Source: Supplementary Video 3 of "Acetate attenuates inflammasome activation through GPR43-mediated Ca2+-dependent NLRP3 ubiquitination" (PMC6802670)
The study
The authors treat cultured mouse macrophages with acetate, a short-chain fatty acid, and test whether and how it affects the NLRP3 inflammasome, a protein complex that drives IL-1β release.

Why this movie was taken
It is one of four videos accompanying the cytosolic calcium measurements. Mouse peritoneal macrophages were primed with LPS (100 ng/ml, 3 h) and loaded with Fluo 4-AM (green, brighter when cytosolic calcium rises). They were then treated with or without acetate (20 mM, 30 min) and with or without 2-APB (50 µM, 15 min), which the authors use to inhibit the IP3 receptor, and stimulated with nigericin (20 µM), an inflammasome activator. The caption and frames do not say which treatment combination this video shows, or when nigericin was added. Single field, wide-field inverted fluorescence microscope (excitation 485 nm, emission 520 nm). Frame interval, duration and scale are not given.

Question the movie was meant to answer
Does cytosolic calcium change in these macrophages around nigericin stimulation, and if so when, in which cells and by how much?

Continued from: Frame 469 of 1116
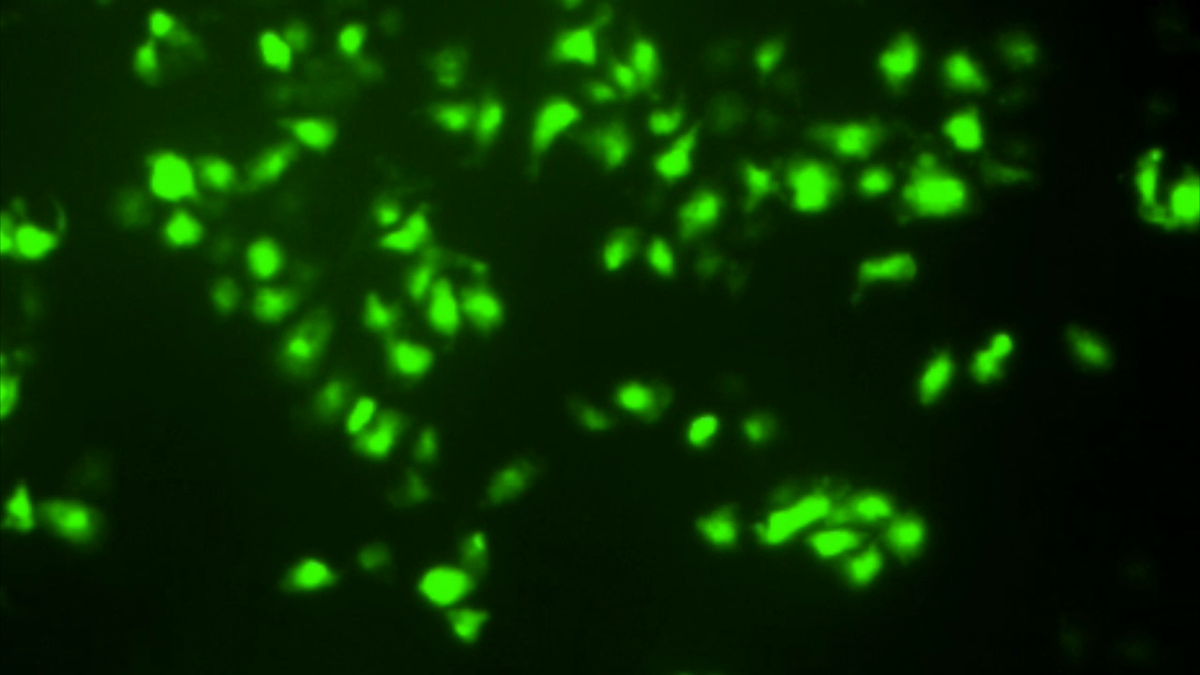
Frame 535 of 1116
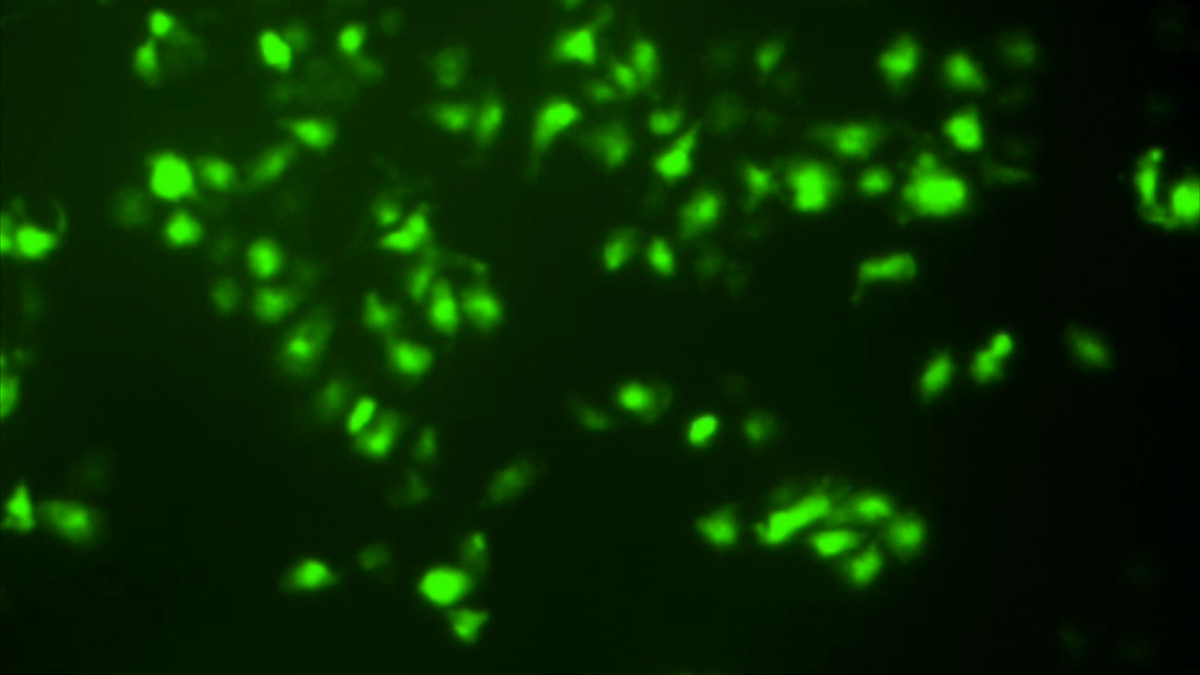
The macrophages continue to lose Fluo-4 signal, nearly all of them now and with no new responder, spike or spreading wave. The typical cell loses about 16% over this interval. In the central cluster, the middle cell's saturated core shrinks step by step, and the lower and right-hand cells fade with it at a similar pace. The lower cluster loses 12–24%. The large cell below the central cluster fades less, with a shrinking saturated core, and the patchy cell in the upper right group barely changes.

Cells therefore stand at very different stages. Once the haze is discounted, about a third lie below their starting signal while others remain at twice it. Bleaching may add to the fade but should not produce this spread under shared illumination; cell-specific dye loss and calcium clearance fit better. The haze almost levels off, so release of dye may be slowing or balanced by dilution. It does not fade with the cells as scattered light should. Outlines persist, which argues against widespread rupture by this point but does not exclude small membrane pores. The staggered calcium rises seen earlier appear to have ended.

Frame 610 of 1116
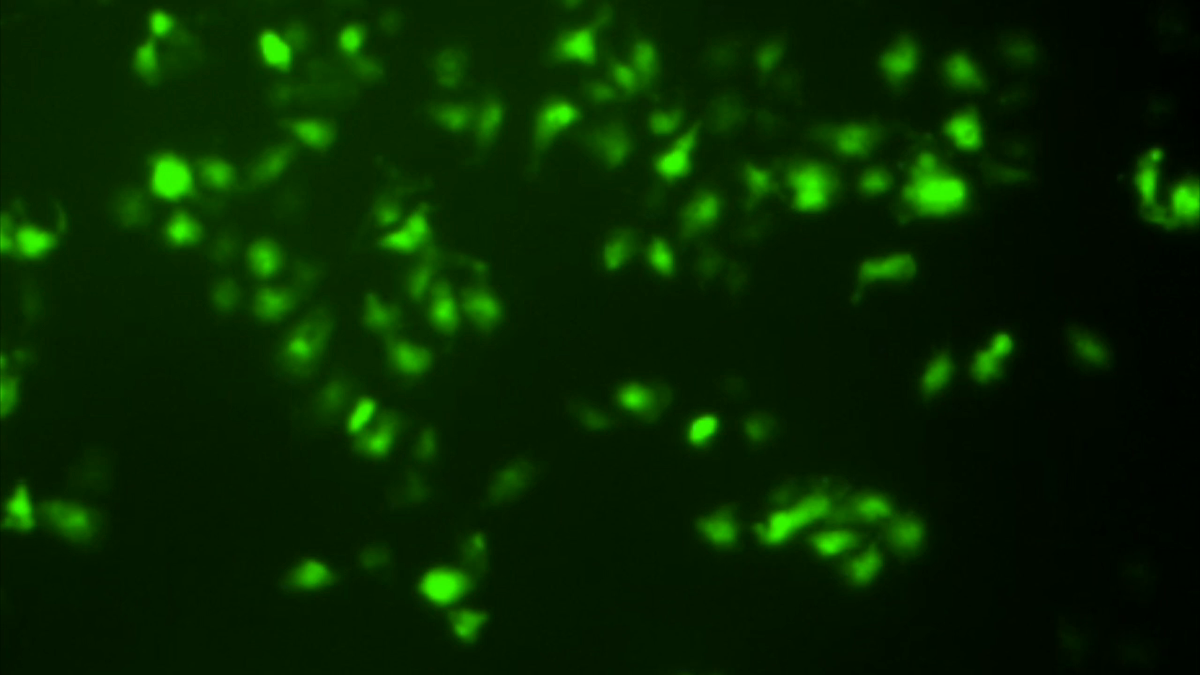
The macrophages continue their smooth loss of Fluo-4 signal, and none shows a new rise, spike or abrupt emptying. In the central cluster, the middle, right-hand and lower cells fade at similar rates, and the middle cell is now out of saturation. The long bright cell in the lower cluster loses most of its saturated core, and the large cell at the lower edge of the field loses about a third of its own, so it is declining with the rest. About half the cells are now below their starting signal once the haze is discounted.

The speed of the fade still differs severalfold between cells, which bleaching alone would not give; dye loss, with calcium clearance underneath, fits better, though this signal cannot separate them. The haze between cells neither grows nor shrinks while the cells dim by almost a fifth, so it is not mainly scattered light and could be dye already outside. Fine processes and speckles beside the central and lower clusters become slightly clearer, probably through reduced glare rather than new outgrowth. Stable outlines argue against widespread rupture, but dye content no longer does.

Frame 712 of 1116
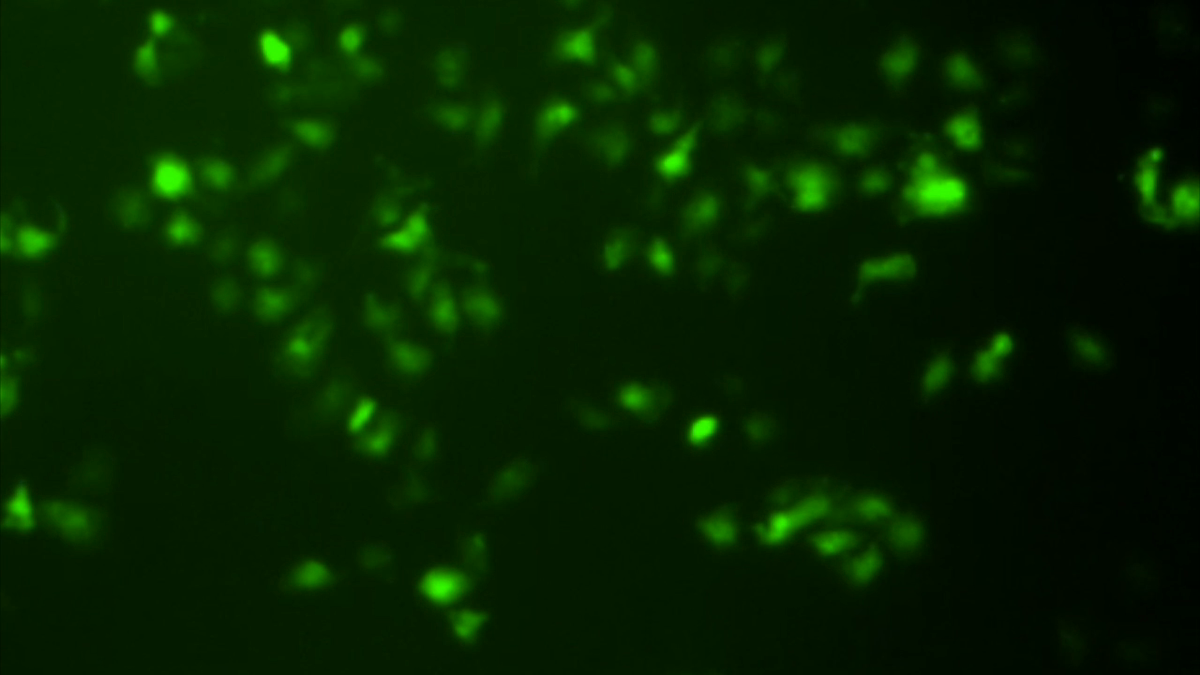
The macrophages all keep losing Fluo-4 signal, about a fifth over this interval, and none starts a new calcium rise. In the lower cluster, the long cell dims along its length until only its lower end remains bright, while the cells around it fade too. The elongated cell between that cluster and the upper right group dims evenly without changing shape. The small, compact cell above the lower cluster and the large one in the upper right group are brightest, and their saturated areas shrink by about a third, so they are declining as well.

Three quarters of the cells now lie below their starting signal once the haze is discounted. The fade has no step and spares no readable cell, as bleaching or slow dye loss would produce; its cell-by-cell differences in timing and speed favour dye loss, with pumps perhaps lowering calcium too. The haze between cells does not fade with them. The cells neither swell visibly nor empty suddenly, so there is no sign of ballooning or abrupt rupture. In other macrophages, however, gasdermin D pores let small proteins out before lysis (PMC5682879), so gradual dye loss is compatible with pores. Inflammasome assembly is not something Fluo-4 reports.

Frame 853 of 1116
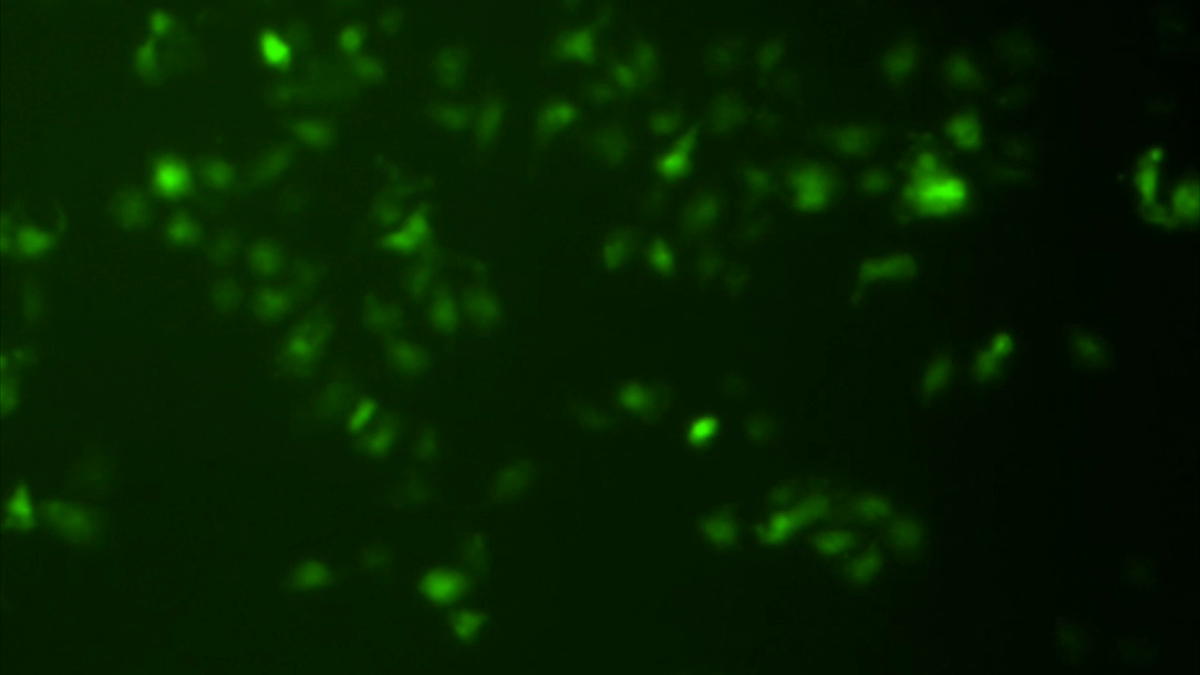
The macrophages stay quiet, and their Fluo-4 signal continues to sink by about a further quarter, with no new calcium rise, spike or wave. The brightest cells become readable. The large cell near the lower edge of the field loses the last of its saturated core, and the compact cell above the lower cluster and the large one in the upper right group lose most of theirs. They were declining with the rest, only from a later or higher peak, rather than holding a separate, maximal calcium plateau.

The elongated cell and the lower cluster also dim gradually without changing shape. About nine in ten cells now lie below their starting signal once the haze is discounted. Since resting calcium is the floor that pumps normally restore, most of this deficit must be lost or bleached dye rather than calcium recovery. Bleaching alone fits poorly: companion cells given 2-APB without acetate mostly held their raised signal in a longer recording, although equal illumination is not documented. The haze between cells stays level as the cells dim. No cell balloons or suddenly empties, so lysis remains unseen.

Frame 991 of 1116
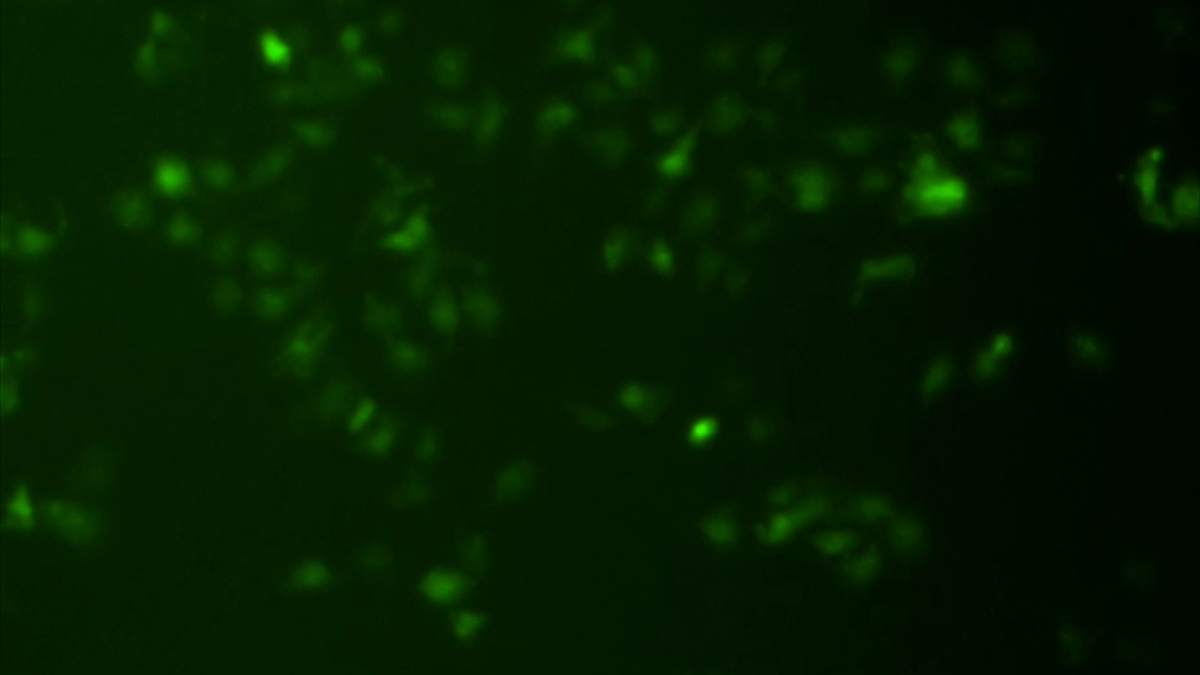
The macrophages remain quiet: Fluo-4 signal keeps sinking slowly and smoothly across the field, and no cell starts a new calcium rise, spike or wave. The large cell in the upper right group shows it best, as the last of its saturated core disappears and internal texture emerges that glare had hidden. The elongated cell below it, the pair in the middle of the field and the lower cluster fade as well. The compact cell above the lower cluster keeps only a small saturated spot, so it is becoming readable and is declining too.

The fade is slowing because most cells have little signal left above the haze, typically about a quarter of where they began. Dimmer cells therefore cannot be taken as cells back at resting calcium; they have mostly lost working dye, by leak, export, bleaching or some mixture. The haze between cells stays nearly constant, as it would if much of that dye were outside. The macrophages keep their outlines and positions, so widespread rupture remains unseen this late after nigericin, but so much missing signal means that small membrane pores cannot be excluded.

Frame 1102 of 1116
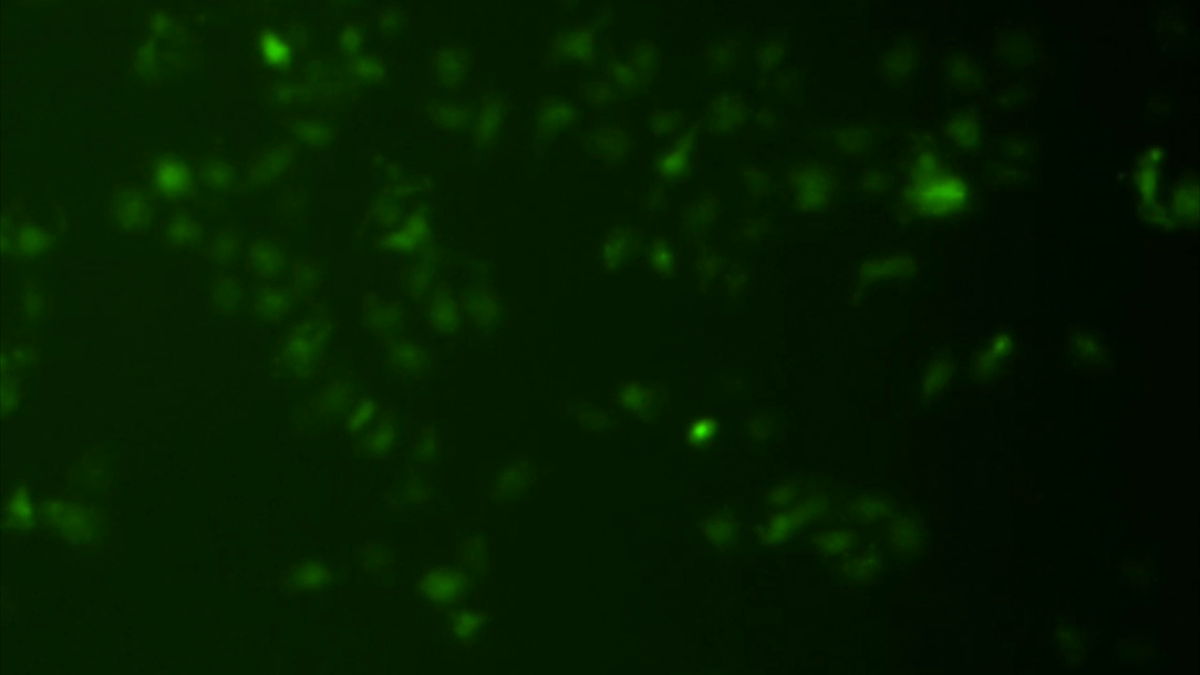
The macrophages end the recording quiet: Fluo-4 signal sinks by about another tenth in nearly every cell, and none starts a calcium rise, spike or wave. The large cell in the upper right group dims further, while the elongated cell below it and the lower cluster fade smoothly without changing shape. Even the compact cell above that cluster is almost out of saturation. The haze between cells is nearly as strong as at mid-recording.

Across the movie, then, these acetate- and 2-APB-treated macrophages show a small early gain after nigericin, a large rise in essentially every cell, and a decline in all of them. About 15 cells rise within some 70 frames and most of the rest around frames 180–235; individual peaks are mostly at frames 210–385 and at least two to three times the start, with saturation hiding more. Early risers also fade early. By the end the typical cell keeps about a quarter of its starting signal above the haze, so dye loss or bleaching, not calcium recovery alone, shaped the decline. 2-APB did not prevent the rise. Outlines argue against widespread rupture, but the lost dye leaves pores possible; inflammasome assembly remains untested here.

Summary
These LPS-primed macrophages set cytosolic calcium by balancing entry and store leak against pumping, and nigericin disturbs the ion gradients behind that balance. The captions identify acetate plus 2-APB and place nigericin at about frames 82–89; without a frame interval, timing is known only in frames, and the image refreshes only about every eight frames, so brief spikes could be missed. Before addition, Fluo-4 was nearly steady, drifting up a few percent. The response then had three stages. Nearly all cells gained about 20–30% by frames 103–121, and in most this partly subsided by frame 145; addition may have contributed. About 15 cells instead climbed early and stayed high. From about frame 160 nearly every other cell made a larger, lasting rise, so the typical cell reached about 2.4 times its start by frames 263–319. Decline followed, beginning in the early responders while others still rose, and involving nearly all cells after about frame 395. Haze between cells grew from about frame 200 to 500 and then persisted. By frame 1102 the typical cell kept about a quarter of its starting signal above that haze, so the decline cannot be pure calcium recovery.

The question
Mostly answered for this condition. Cytosolic calcium probably rises after nigericin in essentially all cells: every one of 80 measured reached at least 1.6 times its start, and most 2–3.4 times, at peaks mostly between frames 210 and 385. Onset varies between cells and is unrelated to position in the field. These sizes are lower limits for strong responders, because about a third of cells saturate over much of their area, and Fluo-4 is not ratiometric, so they are not calcium concentrations. In other macrophages nigericin-evoked calcium has also been followed with Fluo-4 (PMC9606686). The decline does not show calcium returning to rest. The steady frames before addition support a link to nigericin, but without a vehicle-addition control they do not prove it. The companion videos (LPS alone, acetate, 2-APB) also show a rise after nigericin, so neither drug alone nor both together abolished it. The typical signal ends below its start in both acetate videos, slightly above it with LPS alone, and about threefold above it with 2-APB alone. That is one field per condition with unmatched recording lengths and display scaling, so it is a lead rather than a result.

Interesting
1. First to rise, first to fall: the time of half-rise predicts the time of half-decline (rank correlation about 0.77), and cells end below their own start while haze outside persists. Bleaching alone fits poorly, because it should act on all cells together, no decline preceded nigericin, and most cells in the 2-APB-only video kept their signal. Each cell's calcium rise may be followed by dye loss through pores or export. In other macrophages gasdermin D pores pass small proteins before lysis (PMC5682879). Moderately sure of dye loss, unsure of the route. Test with propidium iodide, a calcium-insensitive dye, gasdermin D-deficient cells and probenecid.

2. Touching cells responded no more alike than distant ones, without visible waves. Each cell may cross its own threshold, set by potassium loss, priming or pump capacity. Fairly sure of the asynchrony, unsure of its cause. Test by imaging potassium and calcium together, with an ASC reporter to ask whether early responders form specks.

3. The small early gain and larger late rise resemble the two-phase response to ATP, in which potassium efflux is needed only for the second, entry-dependent phase (PMC5399176). The late rise persisted despite 2-APB, suggesting entry, incomplete block or slowed clearance. Low confidence in the source, and the first phase could be partly an addition artefact. Test with vehicle addition, high-potassium or calcium-free medium, thapsigargin, a selective store-operated channel blocker and IP3 receptor knockout, using a ratiometric dye.

